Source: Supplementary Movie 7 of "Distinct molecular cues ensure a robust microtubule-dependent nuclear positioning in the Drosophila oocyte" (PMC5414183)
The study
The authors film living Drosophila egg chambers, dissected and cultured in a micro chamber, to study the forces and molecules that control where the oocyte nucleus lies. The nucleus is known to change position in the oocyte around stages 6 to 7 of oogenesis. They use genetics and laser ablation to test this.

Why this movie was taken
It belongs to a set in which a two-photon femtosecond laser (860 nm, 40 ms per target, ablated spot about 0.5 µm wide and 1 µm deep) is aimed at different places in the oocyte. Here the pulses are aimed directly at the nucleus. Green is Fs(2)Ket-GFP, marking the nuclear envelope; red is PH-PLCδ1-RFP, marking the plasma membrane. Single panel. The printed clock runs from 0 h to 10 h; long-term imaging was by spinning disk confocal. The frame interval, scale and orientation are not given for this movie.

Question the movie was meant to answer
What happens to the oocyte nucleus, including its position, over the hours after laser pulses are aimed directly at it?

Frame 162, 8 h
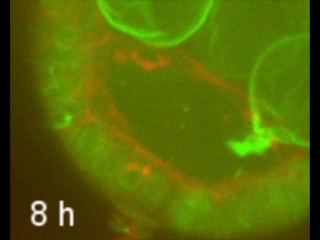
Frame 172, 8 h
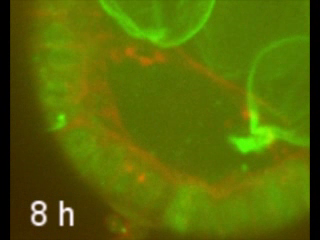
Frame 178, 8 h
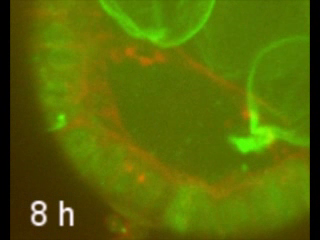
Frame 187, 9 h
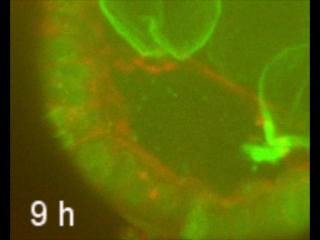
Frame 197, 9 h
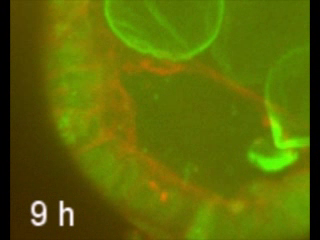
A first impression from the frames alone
The nurse cell nucleus narrows to a tip that may cross the anterior membrane, perhaps through a ring canal, and touches the oocyte nucleus. Seen: the side nurse nuclear envelope changes from a broad curve (frames 142-149) to a sharp, bright corner. That corner appears to pass the line of the anterior PH-PLCδ1-RFP membrane and lie beside the oocyte nucleus. The membrane line meets the nurse envelope above the tip (frames 186-204), and PH patches lie next to the tip. Established: the oocyte is joined to nurse cells by ring canals, and nurse nuclei can obstruct ring canals in some mutants that fail to dump their cytoplasm. Inference: the two patches may be the rim of a ring canal cut side-on, with the nurse nucleus drawn into its opening and the oocyte nucleus seated at the mouth. The notes describe a pointed contact but not a possible crossing. If real, retention here could be a nucleus-nucleus plug rather than cortical anchoring. Overlap in depth is a serious alternative.

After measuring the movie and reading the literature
Nurse nucleus pokes toward the egg nucleus
In one filmed egg chamber, hours after laser shots, the nucleus of a neighbouring nurse cell narrows to a point at what is probably the channel joining it to the egg cell and appears to touch the egg cell's nucleus, but flat images cannot show whether it passes through or holds the egg nucleus in place.

Nurse cells feed the fly oocyte through ring canals. The first reader saw a nurse nucleus narrow to a tip beside the oocyte nucleus, between two PH-PLC patches, and proposed that it enters a canal and plugs it. The tests that would decide this (z-stack, canal marker, cutting the tip) cannot be run on these files.

The pointed shape is real, in 1 of 6 movies. It develops gradually among about 43 distinct time points. The patches are probably a canal rim: at frames 93-104 they belong to an ellipse with a hole, and their spacing stays at 33-40 px to frame 183. After that the second patch is lost or only 23-25 px away, which weakens the rim reading late on. PH marks similar rings in 3 of 5 other movies. The nurse envelope is first concave, 30 px away; it reaches -14 px by frame 129, about 0 by 147, and +1 to +3 afterwards. By eye the V apex goes farther, some 7-16 px past the line. Later the V lies on or over the oocyte nucleus.

Entry into the canal is inference. Bleed-through is only 2-4 grey levels, so red signal across the opening is real membrane: a limb of the ring or an unbroken sheet. Nurse envelopes overlap the anterior membrane in projection from frame 1, and the envelope crosses another membrane line beside the canal. I put entry near 45% and projected abutment at 38%.

The plug idea is not supported. The oocyte nucleus reaches the site about frames 133-143, before the sharp tip, and such a corner is its published docking place. Release is untested.

Contact between the two nuclei is seen in 0 of 5 other movies. Movie 8 has a similar wedge between PH patches, away from the oocyte nucleus. Movies 6 and 9 show pinched nurse nuclei; in Movie 9 the ring is not entered in 12 h. Movies 10 and 12 show dents only, but end at 4.75 h. Nurse nuclei wrinkle in 5 of 5, so culture or light stress may matter; this is untested.

The paper gives Movie 7 one sentence; Figs 2 and 3 and the supplement passages examined do not show or discuss this event. The nearest known result is canal blocking by nurse nuclei in frl, ena and cdc42 mutants at stages 10B-13. What is left as new is one earlier chamber and apparent contact with the oocyte nucleus.

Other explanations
A. Nurse nucleus only abuts the canal mouth or anterior membrane, and projection makes it look as if it crosses (about 38%). For: overlap from frame 1; PH signal across the chord; second membrane line crossed away from the ring. Against: sharpening lies between the two rim points, where the envelope had been concave.
B. Patches are PH aggregates or membrane folds, not a ring canal (about 15%). For: extra blobs at frames 104-118; unstable second patch after 183. Against: hole at frames 93-104, 33-40 px spacing for 18 time points, comparable rings in 3 of 5 movies.
C. Oocyte nucleus pulls the nurse envelope by adhesion (about 5%, may coexist). For: contact precedes the sharp tip. Against: the envelope was already advancing (-29 to -14 px, frames 112-129).
D. Culture or light damage softens the nuclei (about 65%; a cause compatible with the best explanation and A, not an alternative geometry). For: nurse nuclei wrinkle progressively in 5 of 5 other movies. Untested directly.
E. Display, saturation or bleed-through (<3%). Against: 2-4 levels of bleed-through; few saturated pixels after the first frames.

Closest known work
Nearest: PMC12915960 (opened passages): nurse nuclei block ring canals in frl, ena or cdc42 loss, at stages 10B-13; Ena-dependent ring-canal actin cables exist from stage 7. Same: nurse nucleus at or in a ring canal. Left as new, if real: one earlier-stage chamber with no such mutation stated, and apparent contact with the oocyte nucleus.
PMC10814754 (opened passages): review of oocyte nucleus migration and anchoring; no nurse-nucleus contact in passages read.
PMC11385318 (opened passages): ring canals reach nearly 10 um, so the estimated 6-7.5 um is plausible.
PMC8896832 (opened, a check, word search returned nothing; abstract): dynein-driven bulk transport through ring canals, a possible force.
PMC8106954 (opened, a check, word search returned nothing): ring canal stability.
PMC13286353 (abstract opening only): volume EM of ring canals.

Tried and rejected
Bleed-through as the source of red between the patches: rejected, 2-4 levels. Counting each frame as independent: rejected, about 43 real time points. Tip pulling the oocyte nucleus to the site: rejected on timing. Ring spacing constant to the end: not held, only to frame 183. Absence without ablation: not claimable, those movies end at 4.75 h. Crossing in Movie 9: not seen. Automatic scale-bar reading: used for Movie 8 only. Literature searches gave no direct match for nurse nuclei entering the oocyte or touching its nucleus; the search covers only open papers, so older work may be missed.

